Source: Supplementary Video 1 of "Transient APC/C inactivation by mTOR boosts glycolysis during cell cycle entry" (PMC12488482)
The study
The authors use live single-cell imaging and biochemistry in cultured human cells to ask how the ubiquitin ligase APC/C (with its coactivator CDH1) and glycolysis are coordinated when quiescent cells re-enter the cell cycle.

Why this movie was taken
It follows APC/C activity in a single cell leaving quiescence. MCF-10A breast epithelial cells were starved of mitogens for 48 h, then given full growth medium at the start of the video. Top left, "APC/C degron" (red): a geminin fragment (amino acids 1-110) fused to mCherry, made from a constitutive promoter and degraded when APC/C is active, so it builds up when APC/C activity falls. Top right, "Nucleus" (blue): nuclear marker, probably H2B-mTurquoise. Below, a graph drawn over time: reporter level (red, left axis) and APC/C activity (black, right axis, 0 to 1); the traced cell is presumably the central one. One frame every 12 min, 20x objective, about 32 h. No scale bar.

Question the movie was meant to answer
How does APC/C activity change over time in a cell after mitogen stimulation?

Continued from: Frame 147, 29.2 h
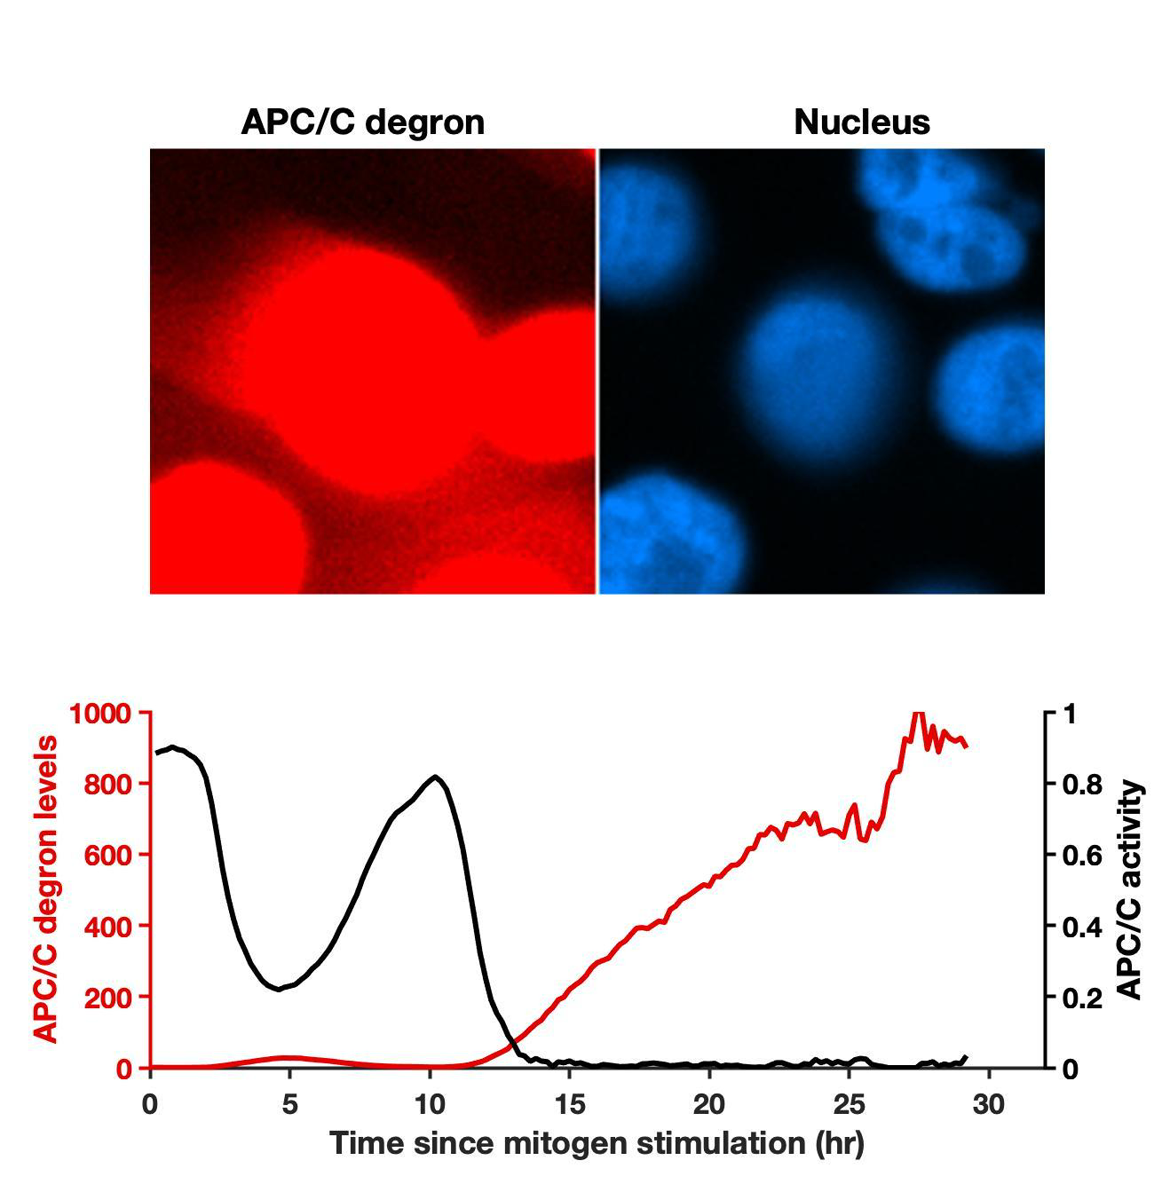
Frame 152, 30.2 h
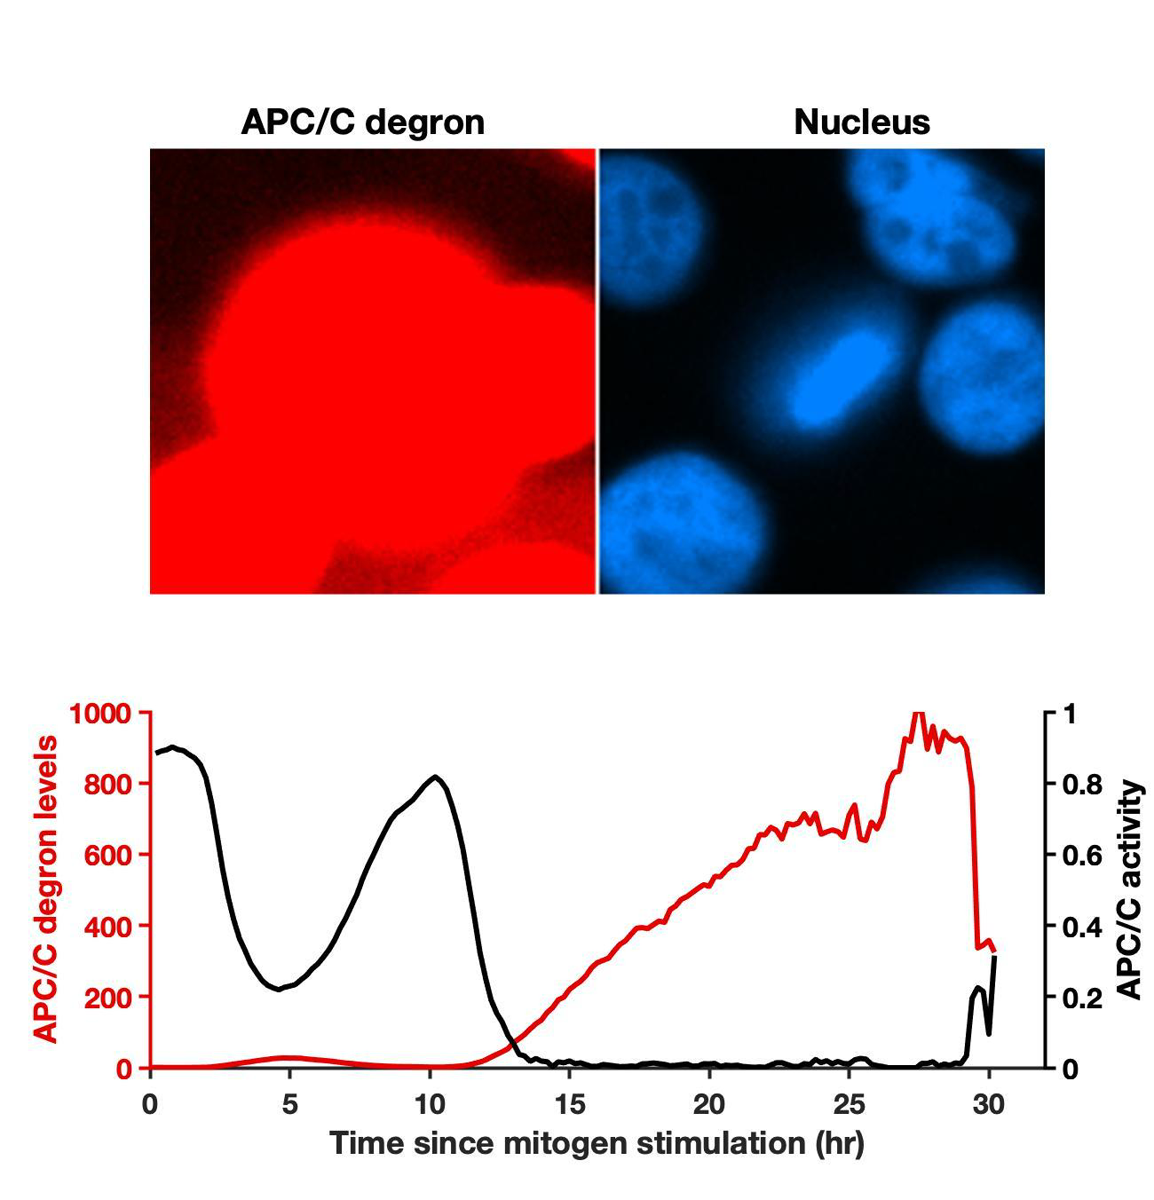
The central cell enters mitosis and reaches metaphase, confirming late G2 just beforehand, but APC/C has probably not begun clearing its degron. Chromatin becomes uneven at 29.4 h and clumped by 29.6 h as saturated degron floods the cytoplasm: the nuclear envelope has broken down. Chromosomes align into a compact plate by 29.8 h and have not separated by 30.2 h.

The measured drop from about 900 to 340 units within two frames is therefore mainly nuclear degron diluting into the cell. It then holds near 330–355, consistent with the spindle checkpoint restraining APC/C-CDC20 until chromosomes attach. Calculated activity jumps to about 0.22, falls to 0.1, then reaches 0.31, probably largely because the calculation reads this redistribution as destruction; the last rise could include real activation, but the degron barely falls. My earlier use of a sustained fall as a sign of destruction missed this dilution.

The upper-left post-mitotic neighbour regains nucleoli and stays nearly degron-free, consistent with G1 APC/C activity.

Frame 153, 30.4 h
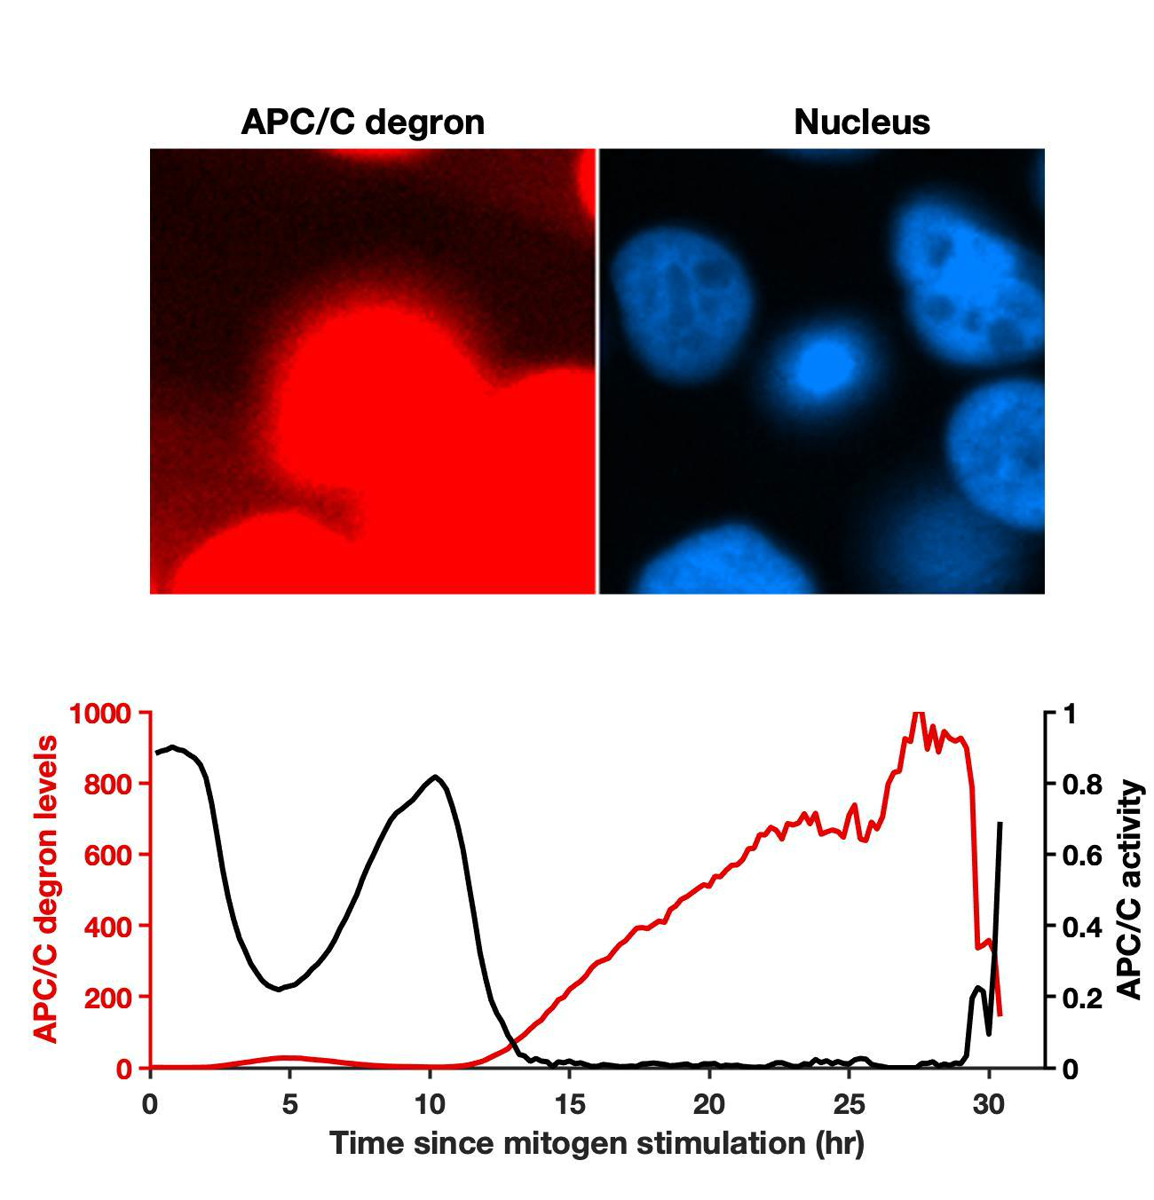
The central cell passes into anaphase or telophase and turns APC/C back on, this time with chromosome separation to prove it. Its single metaphase plate is replaced by two chromatin masses lying on opposite sides of the plate's former position, along the axis perpendicular to it. One is compact and bright and is the daughter now followed, while its sister is faint and blurred, probably at another height. Sister chromatids separate once APC/C-CDC20 has destroyed securin, freeing separase, and cyclin B loss then drives mitotic exit.

Degron falls from about 330 to 150 units in one frame, as calculated activity leaps from 0.31 to 0.69. The nuclear envelope had already broken down and splitting a cell does not itself lower concentration, so destruction probably dominates, though defocus could exaggerate the fall. The rise to 0.31 at 30.2 h may therefore have included the start of real activation. Degron still saturates the display in both dividing halves, so clearance is incomplete.

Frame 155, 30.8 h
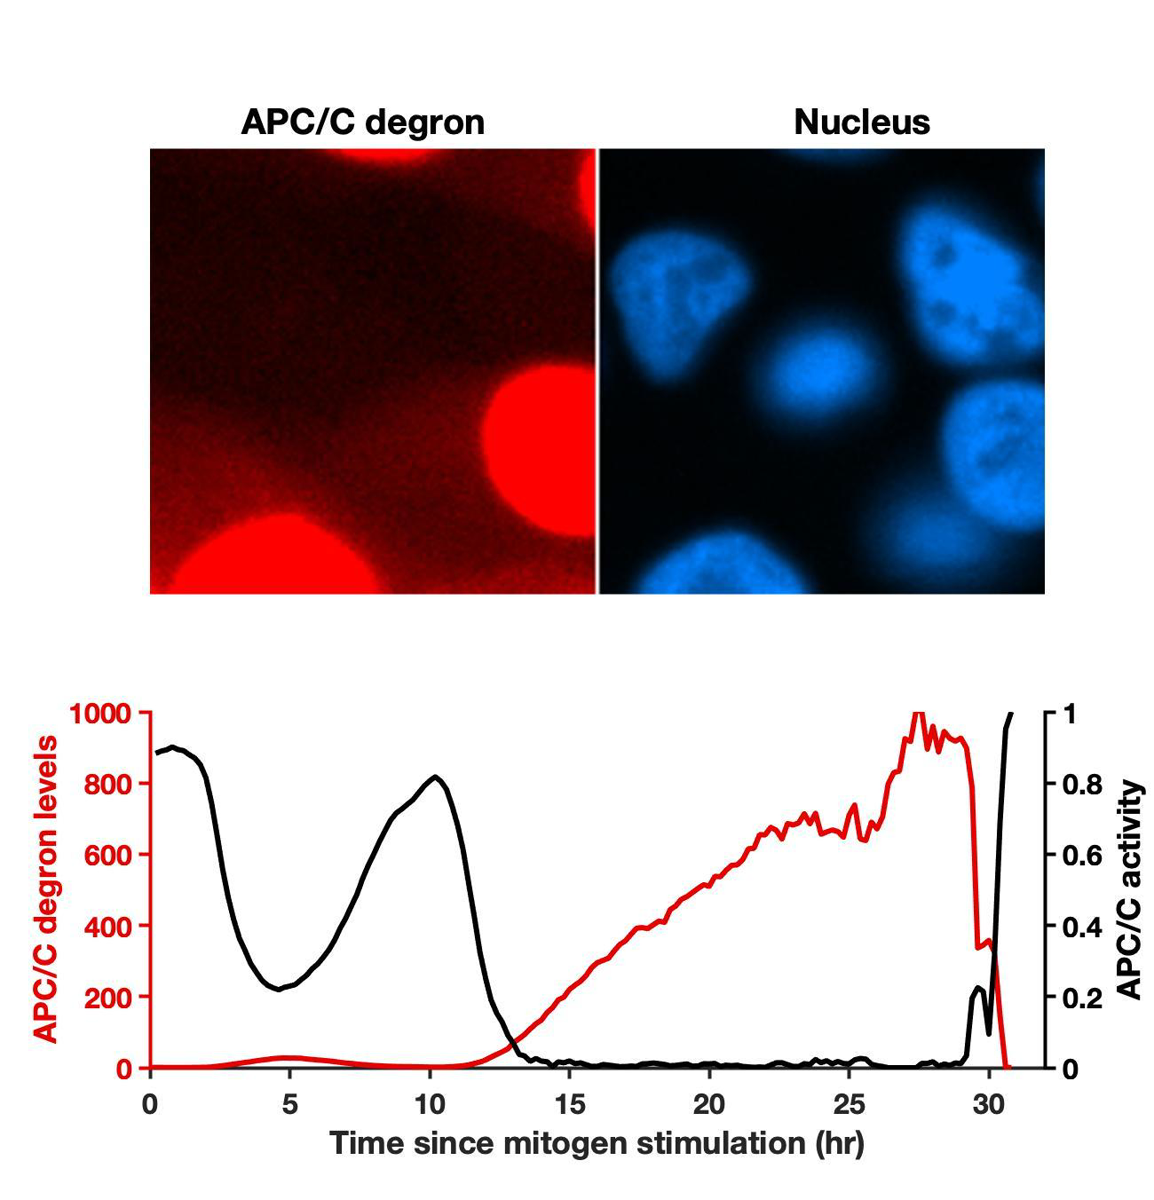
The central cell's division ends with APC/C fully on in both daughters, and its large degron pool is gone. In the followed daughter, degron falls from about 150 units to near zero by 30.6 h and stays there, while calculated activity rises to about 0.95 and then 1.0, the top of its axis. The sister's half also darkens at 30.6 h. Both chromatin masses remain visible and the adjacent interphase neighbours stay saturated, so this is cell-specific destruction; defocus, my caveat at 30.4 h, cannot explain it.

Clearing the last 150 units takes one 12-minute frame, whereas the roughly 30-unit first pulse took hours to fade. Mitotic exit therefore restores APC/C far faster than the early rebound. In other work, falling CDK activity lets phosphatases activate CDH1, which takes over from CDC20; the reporter cannot separate them.

The followed daughter's chromatin broadens and dims, consistent with telophase decondensation, though it remains blurred and without visible nucleoli.

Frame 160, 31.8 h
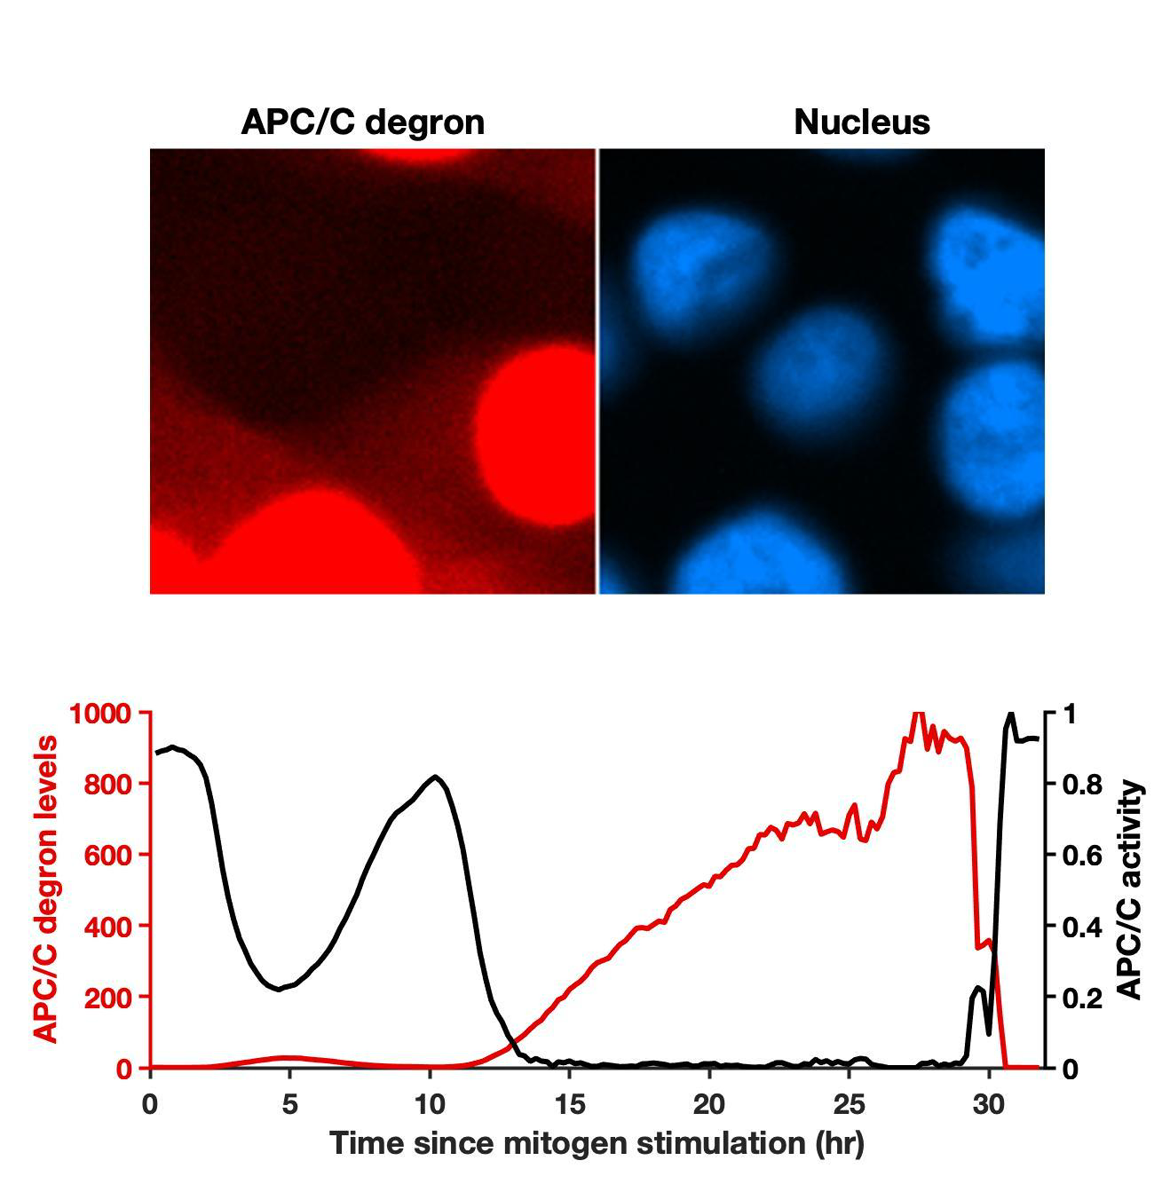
The followed daughter is settling into early G1 with APC/C held on, rebuilding an interphase nucleus while it destroys reporter as fast as it is made. Its chromatin spreads and dims steadily from the compact post-division mass into a larger, rounder nucleus, with fine texture returning by 31.6–31.8 h. Degron stays near zero while the adjacent saturated neighbours hold theirs. The sister's blurred nucleus drifts farther away as the two separate.

Calculated activity slips from 1.0 to about 0.92 by 31.2 h and then stays flat, close to its starting level. The 1.0 I called fully on was therefore probably a brief overshoot of the calculation as the large pool vanished, not a loss of activity afterwards. CDH1 probably sustains this state now.

Across the record, APC/C in this cell dips partially and reversibly, shuts off durably for about 16 h, and returns at mitotic exit. Whether the daughter will cycle again or become quiescent cannot be told yet.

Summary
APC/C with CDH1 destroys the geminin degron in quiescent and G1 cells, so the degron accumulates only when APC/C weakens. The traced MCF-10A cell began with activity near 0.9. From about 2 h after mitogens, activity fell to about 0.22 at 4.6 h, then recovered to about 0.82 by 10.2 h while the small degron pool cleared, all without division. A second fall took it to about 0.05 by 13.2 h and near zero by 13.5 h, where it stayed for about 16 h as degron climbed to roughly 1,000 units. This hold fits the CDK2–EMI1 switch known from other work (PMC8343065) and probably spans S and G2; neither CDK2 nor DNA synthesis was measured. The nuclear envelope broke down near 29.6 h and chromosomes separated by 30.4 h. APC/C then returned within about half an hour, leaving the daughter dark at about 0.92. The early dip is probably a direct, transient effect of mitogen signalling on CDH1.

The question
In the traced cell, APC/C activity changes in two waves: a partial, reversible dip (about 2–10 h), then a complete, lasting inactivation (from about 10.5 h) that ends only at mitotic exit. The movie answers this clearly for one cell. The 4.0, 8.0 and 11.6 h frames show the dip and rebound, 13.2–28.0 h the sustained loss, and 30.4–30.8 h the return with chromosome separation. Three neighbours repeat the pattern, gaining some degron early, losing part or all of it, then filling completely, though only one cell has a trace. The movie shows neither what causes the dip nor any link to glycolysis, and activity is calculated, so changes in reporter synthesis could distort its depth. The paper's companion movies point to the cause: the early degron pulse after mitogens is nearly absent with rapamycin or CDH1(T129A), present and longer-lasting with CDH1(T129D), and fails to reverse with a phosphatase inhibitor. That fits rapamycin-sensitive signalling restraining CDH1 through T129, and phosphatases restoring it.

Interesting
1. Neighbours inactivated APC/C fully at very different times (about 10, 17 and 19 h). The neighbour below held intermediate degron for hours first, suggesting graded inhibition before the switch. Two nuclei above had only a faint trace near 13–16 h and still cleared the reporter past 28 h. They stay pressed together with small extra nuclei beside them, so they may be one binucleate cell, perhaps arrested after a failed division (a guess). The spread is clear, its cause unknown; a CDK2 sensor beside the degron in many tracked cells would test whether CDK2 sets the timing.

2. Two cells were full of degron after 48 h of starvation. They may have escaped arrest or stalled in S/G2 (moderately sure they lacked APC/C activity, unsure of state). Similar rare bright cells appear at time zero in the companion movies. EdU labelling and DNA content would distinguish these states.

3. Degron fell from about 900 to 340 units before chromosomes separated, while calculated activity rose to 0.22. This is probably nuclear degron spreading through the cell rather than destruction (fairly sure); the upper-left neighbour's degron likewise filled its whole cell for about an hour before it vanished. Whole-cell quantification, or a non-degradable mutant reporter, would tell: the mutant's nuclear signal should drop equally at envelope breakdown.

